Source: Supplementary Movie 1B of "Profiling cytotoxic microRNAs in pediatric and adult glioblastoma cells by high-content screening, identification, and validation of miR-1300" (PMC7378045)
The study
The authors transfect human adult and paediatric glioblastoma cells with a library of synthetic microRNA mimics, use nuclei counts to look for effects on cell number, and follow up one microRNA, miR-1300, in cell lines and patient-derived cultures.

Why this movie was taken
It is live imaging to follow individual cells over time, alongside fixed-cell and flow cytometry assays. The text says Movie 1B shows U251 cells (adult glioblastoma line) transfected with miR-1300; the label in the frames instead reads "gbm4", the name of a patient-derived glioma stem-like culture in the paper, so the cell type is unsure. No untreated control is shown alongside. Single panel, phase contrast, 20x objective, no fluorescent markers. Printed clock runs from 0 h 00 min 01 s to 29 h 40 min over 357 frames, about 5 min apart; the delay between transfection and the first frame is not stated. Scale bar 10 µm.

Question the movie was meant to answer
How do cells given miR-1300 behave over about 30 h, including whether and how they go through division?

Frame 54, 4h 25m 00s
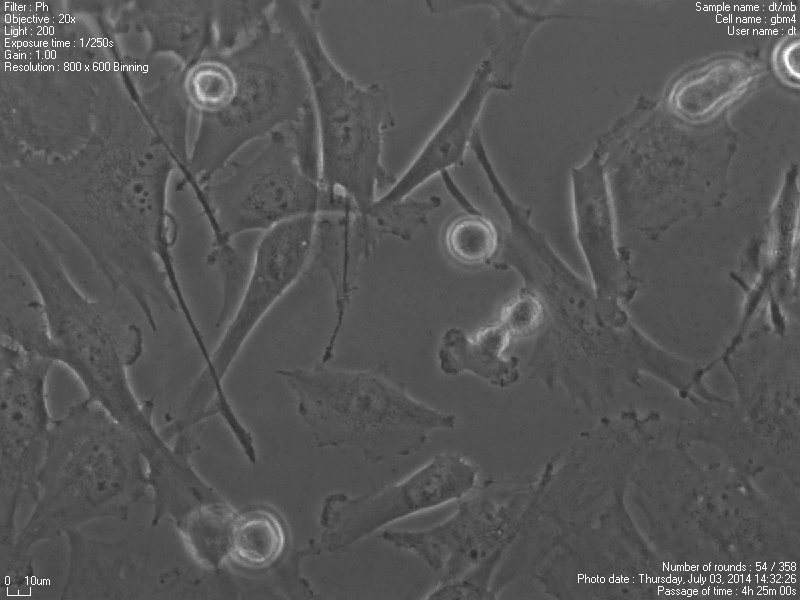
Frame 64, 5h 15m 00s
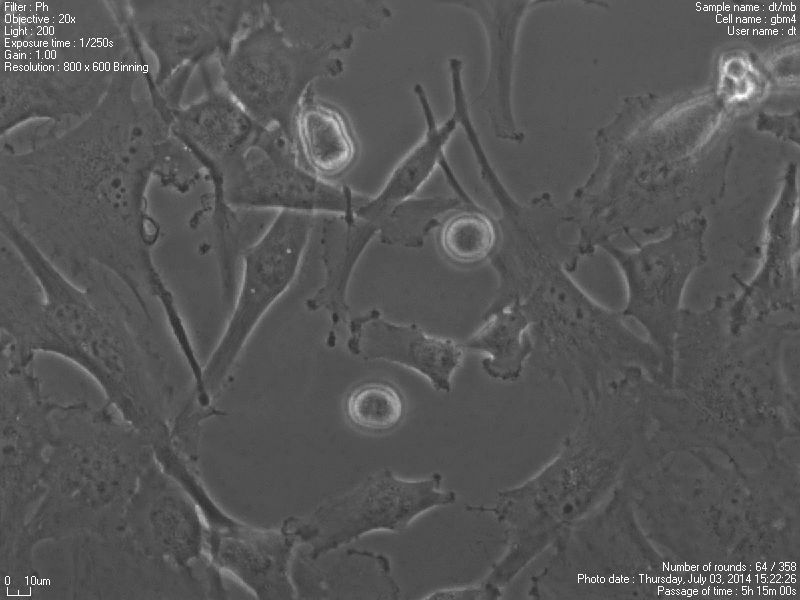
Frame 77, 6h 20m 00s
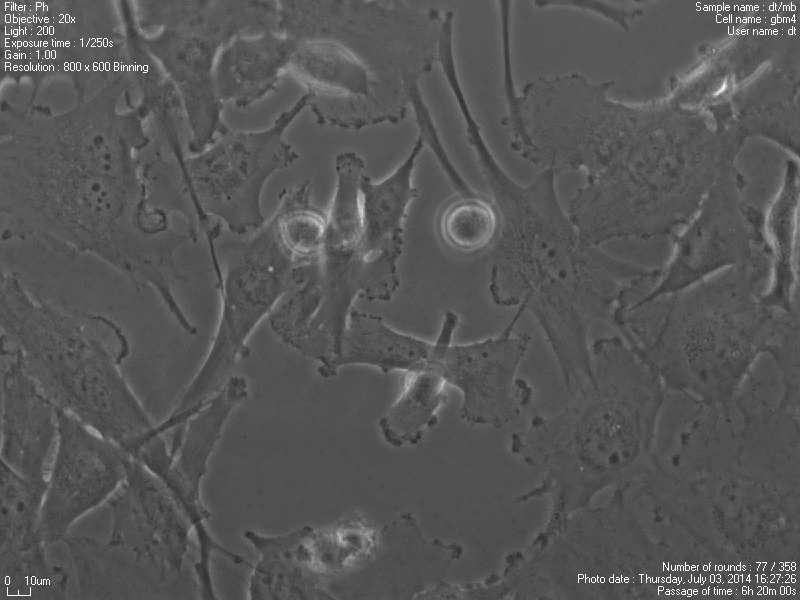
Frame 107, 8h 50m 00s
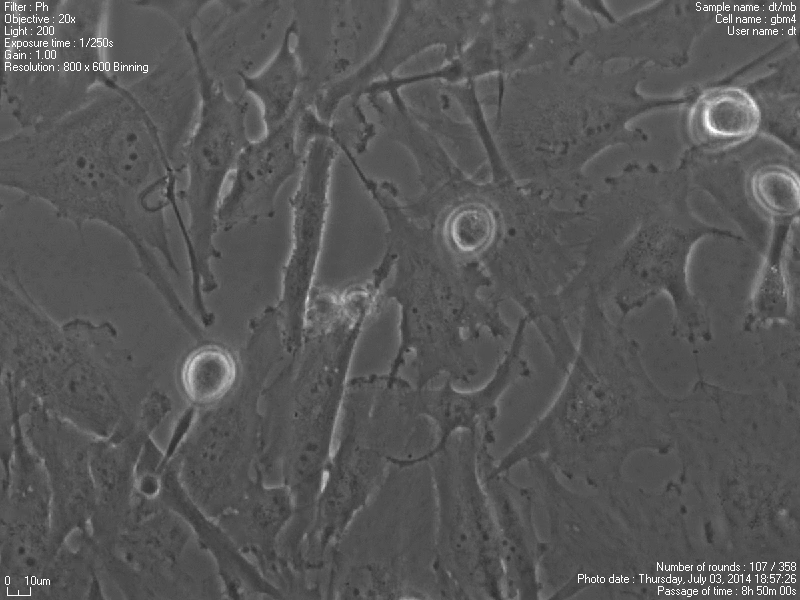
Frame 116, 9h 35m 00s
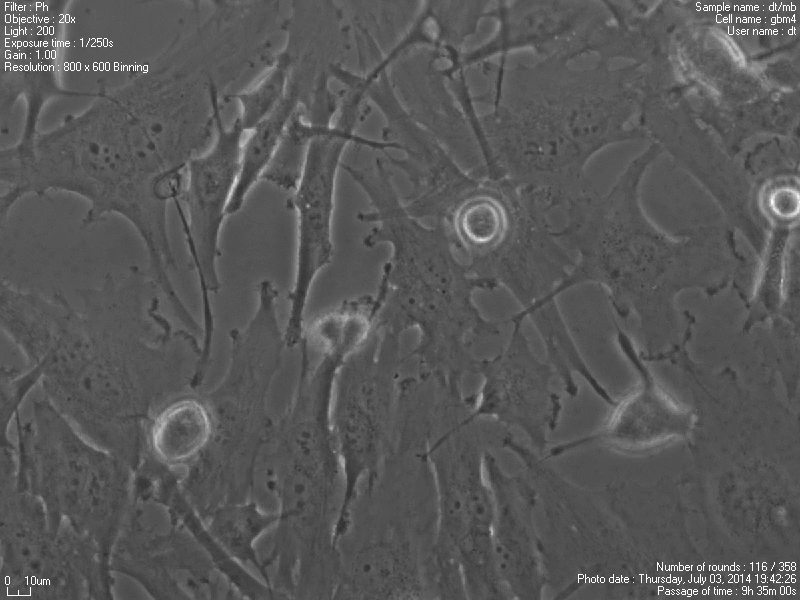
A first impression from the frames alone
A cell stays round for about 18 h, shrinks, blebs abruptly, then collapses into an elongated refractile strip. The frames show a smooth sphere from about 4h10m to 22h05m, with no furrow, a slowly falling radius, whole-surface blebbing by 22h15m and then a bright beaded strip that never respreads. Several neighbours round and cleave within about half an hour, so this duration is extreme. It is known that long checkpoint arrest can end in apoptosis, and that blebbing needs live contractility. The inference is a very long mitotic arrest ending in death. The drawn-out remnant is less usual than round apoptotic bodies and may have been pulled by the cells beneath it. A cell that detached in interphase and died late is the main alternative.

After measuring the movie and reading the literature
Cell stays round 18 hours, then dies
In a film of brain-tumour cells said to carry miR-1300, one of 13 timed cells rounded up as if to divide, stayed a single ball for about 18 hours and then died, while most others began to split or flattened again within about three hours; what held it, and whether miR-1300 mattered, was not tested.

One cell of 13 whose rounding I timed in Movie 1B does what the first reader described. What cannot be tested comes first: there is no chromatin marker, no caspase marker and no control film, so mitotic arrest, apoptosis and any effect of miR-1300 are inferences.

What is seen: a flat cell has one nucleus with three or four nucleoli until 3h45. The nuclear outline and nucleoli then fade as it contracts, and frame-to-frame nuclear correlation falls from about 0.85 to 0.51 and 0.18 while an interphase nucleus stays at 0.80 or above. Contraction adds to that fall, and a nucleolar-contrast measure did not show a loss, so mitotic entry is likely (0.7), not shown. From frame 51 to 266, 17 h 55 min, the cell is round. I viewed every frame and saw no furrow. An automatic outline test was inconclusive because neighbours touch the halo. The cell then blebs over its surface within about ten minutes and collapses into a bright strip that is stretched, bent and carried with the sheet.

Of the 12 other timed roundings, nine furrowed, cleaved or blebbed in about 0.4-2.5 h, two respread, and one was lost undivided after about 2.6 h. A round cell at the right edge also lasts about 9 h, its start unseen.

Two parts of the report are weaker than stated. Shrinkage could be a focus change, since the outer radius is constant. And the cell is oval and dim near 7-8.5 h, while others move under it, then rounds again; it may have left mitosis then. Continued arrest until death is therefore about 0.5.

In Movie 1A, 2 of about 13 rounding cells stay round for about 11.5 h or more. Neither is seen to die, and one rounded slowly. So the long round state occurs in both films, the full sequence in one cell.

The source paper says filmed cells 'initiated mitosis normally' and failed late. Figures 1, 2, 4 and 7 give population data only; the supplement was unavailable. Long mitosis with death is already reported for GBM4 and U251 under a GSK-3 inhibitor (PMC8657225), and arrest of similar length under a kinesin-5 inhibitor (PMC3006339). What remains new is a single 18 h example. It is a caution about the paper's wording, not evidence of a new mechanism.

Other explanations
1. Mitotic entry, then exit without division near 7-9 h, respreading blocked by neighbours that moved beneath (about 0.2). For: aspect 1.25-1.29 and dimming; texture on the open side rose from about 2 to 5 grey levels between frames 51 and 93; the cell then drifted over other cells. Against: about 13 h of near-perfect sphere afterwards; two other undivided cells in this film respread.

2. Interphase detachment and late death (about 0.2). For: detaching cells also round actively and leave retraction fibres (PMC10165398); nucleolar contrast test negative; no later view of chromatin. Against: firmly spread with a sharp nucleus for nearly 4 h; nuclear pattern lost at rounding.

3. Already binucleate cell re-entering division (about 0.05). Against: one nucleus.

4. Culture stress or light damage as the cause: untestable without a control. Others in the field kept dividing.

5. Focus or height change: fits the apparent shrinkage, not the 18 h or the death.

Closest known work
Nearest: PMC8657225 (passages and Table 1 opened). Same GBM4 and U251 names; untreated mean time in mitosis 145 min (GBM4) and 265 min (U251). A GSK-3 inhibitor raised U251 to 795 min, with 34% of U251 and 100% of GBM4 mitoses incomplete, and the paper reports death in mitosis. Same: long rounding, incomplete mitosis, death in these lines. Differs: drug. Left as new: one 18 h example, with its remnant, in a film said to be miR-1300.

PMC3006339 (passages opened): mean arrest 12-30 h under a kinesin-5 inhibitor with caspases blocked; death or slippage are the known fates. Differs: drug, other lines.

PMC8306299 (passages opened): U251 with an M2 agonist, very extended mitosis by time-lapse. Differs: agent.

PMC3763371 (passages opened): ECT2-depleted HeLa round slowly (31 vs 14 min), are flatter, have spindle delays, and mostly fail cytokinesis. Differs: no 18 h block in the passages read.

PMC10165398 (passages opened): interphase rounding on detachment, the basis of rival 2.

PMC5386718 (not opened): mitotic death after tubulin inhibitors, by title.

A search for miR-1300 with mitosis returned only the source paper on that microRNA.

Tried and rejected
A first radial tracker locked off-centre until frame 168; replaced. Automatic ring tracks gave double detections and ran the target into its remnant (25.7 h), so they served only to find candidates. Nucleolar contrast did not fall at rounding. Outline solidity did not separate the target from a furrowing control, and was unreliable for the 1A cells at the frame edge. A metaphase plate was sought and not firmly found. My earlier suggestion that fast rounding points to a target other than ECT2 is withdrawn.

